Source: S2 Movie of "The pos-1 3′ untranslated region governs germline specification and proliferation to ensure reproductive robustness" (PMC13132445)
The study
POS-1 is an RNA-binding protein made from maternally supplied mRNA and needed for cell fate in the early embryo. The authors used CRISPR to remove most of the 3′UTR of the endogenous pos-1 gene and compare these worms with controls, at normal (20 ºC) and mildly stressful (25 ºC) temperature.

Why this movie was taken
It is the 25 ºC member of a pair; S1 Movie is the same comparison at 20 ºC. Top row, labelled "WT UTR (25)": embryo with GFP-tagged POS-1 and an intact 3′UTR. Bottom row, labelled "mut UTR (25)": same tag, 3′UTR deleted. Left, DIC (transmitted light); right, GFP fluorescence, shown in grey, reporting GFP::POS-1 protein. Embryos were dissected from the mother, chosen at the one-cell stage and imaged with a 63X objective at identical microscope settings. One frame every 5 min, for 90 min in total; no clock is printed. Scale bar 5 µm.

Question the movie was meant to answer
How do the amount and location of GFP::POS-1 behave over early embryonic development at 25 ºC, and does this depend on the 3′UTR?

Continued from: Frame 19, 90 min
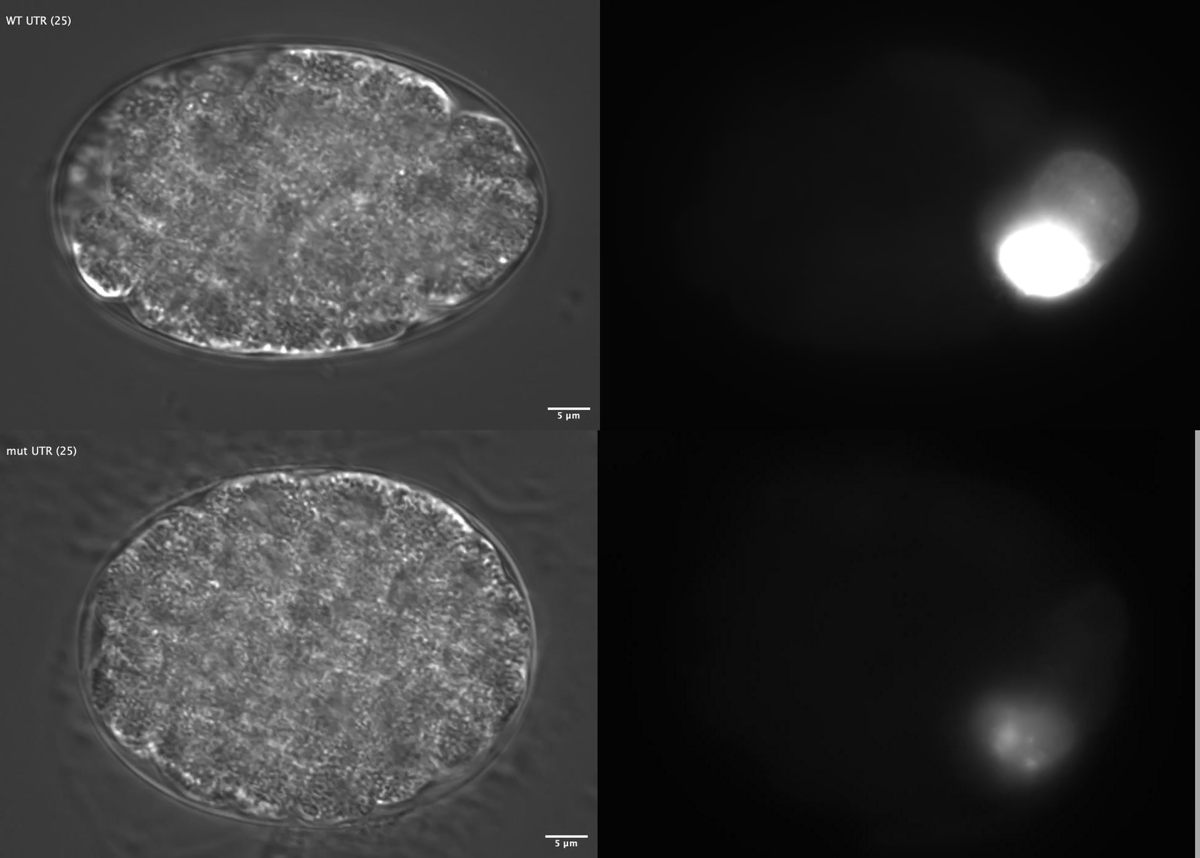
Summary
POS-1 made from maternal mRNA is concentrated in the germline lineage by repeated asymmetric divisions, while somatic cells lose what they inherit. At 0 min, POS-1 forms a gradient, and the mutant is nearly twice as bright throughout. The first division makes this a sharp AB–P1 step by 15 min. By 25 min, control P2 is bright, EMS intermediate and the AB cells low, and P2 contains foci that are probably P granules with attached POS-1 condensates. Until about 25–30 min the whole control embryo gains signal, AB included at first, so new protein is being added as well as sorted. Control P3 forms by 40 min and brightens until partly saturated by 55, probably through continued translation of inherited mRNA, as shown for PIE-1 (PMC6288838). It divides by 65 min into P4 and D. MS/E, then the C descendants, fade to near background (C by about 85 min), consistent with known ZIF-1-dependent degradation, and by 90 min P4 is fully saturated beside a dimming D.

The mutant runs 5, later about 10, min ahead and follows the same lineage pattern, including polarization of P2 at 25 min. Its whole-embryo signal only falls, however. Its germline concentration stays roughly level from P1 to P4, which ends with a few foci beside a nearly dark D.

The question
Partly answered. At 25 ºC, POS-1 becomes restricted to the P lineage with or without its 3′UTR, whereas its amount over time differs strongly. The mutant starts about 1.9-fold brighter (0 min), is about a fifth dimmer in P2 at matched stages (20 versus 25 min), and at most half as bright in P3 (30–45 versus 40–55 min). Unsaturated D cells support the late deficit, even allowing for the 10 min lead and some glare from P4. The 3′UTR therefore appears to limit early POS-1 and support later accumulation, but not to be needed for germline restriction.

In the 20 ºC companion movie (S1) the mutant zygote is even further above its control, about 2.7-fold, but mutant P3 stays within roughly 80–100% of control P3. The strong late deficit may thus be specific to 25 ºC, while the early excess is not. For a related gene, mex-3, the 3′UTR is likewise needed most at 25 ºC, where few embryos lacking it hatch (PMC12710607). One embryo per genotype and temperature, imperfect synchrony, focus shifts and control saturation prevent firm quantification. The movies cannot separate translation, mRNA stability and protein turnover.

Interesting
1. The mutant goes from early excess to late deficit relative to the control, because the control gains POS-1 while the mutant only loses it (totals cross between 15 and 20 min). POS-1 is reported to appear only after fertilization (PMC12710607), so the 3′UTR might repress translation in oocytes, then protect or activate the mRNA in the embryo. Confidence in the crossover is moderate, in the mechanism low. Test: staged quantification from oocyte to P4, with pos-1 smFISH and a photoconvertible tag to separate synthesis from decay.

2. Mutant P4 keeps perinuclear foci although it never accumulates the control's POS-1 (70–90 min). These may be P granules, or the germline P-bodies that contain POS-1 and form in P4 even in embryos lacking P granules (PMC9686995). Confidence is high for the foci, low for which condensate they are. Test: co-image PGL-1 with MEG-1 or CGH-1, and measure POS-1 enrichment across a depletion series.

3. Mutant MS/E start at about two-thirds of the control level and fall to nearly the AB level within 5 min (30–35 min), whereas the control's are still above AB at 55–60 min, about 15–20 min after they are first seen. Lower inheritance explains part of this; ongoing translation in control soma may offset degradation. Confidence is low, because focus varies. Test: compare decay rates from normalized z-stacks, with and without zif-1 RNAi.

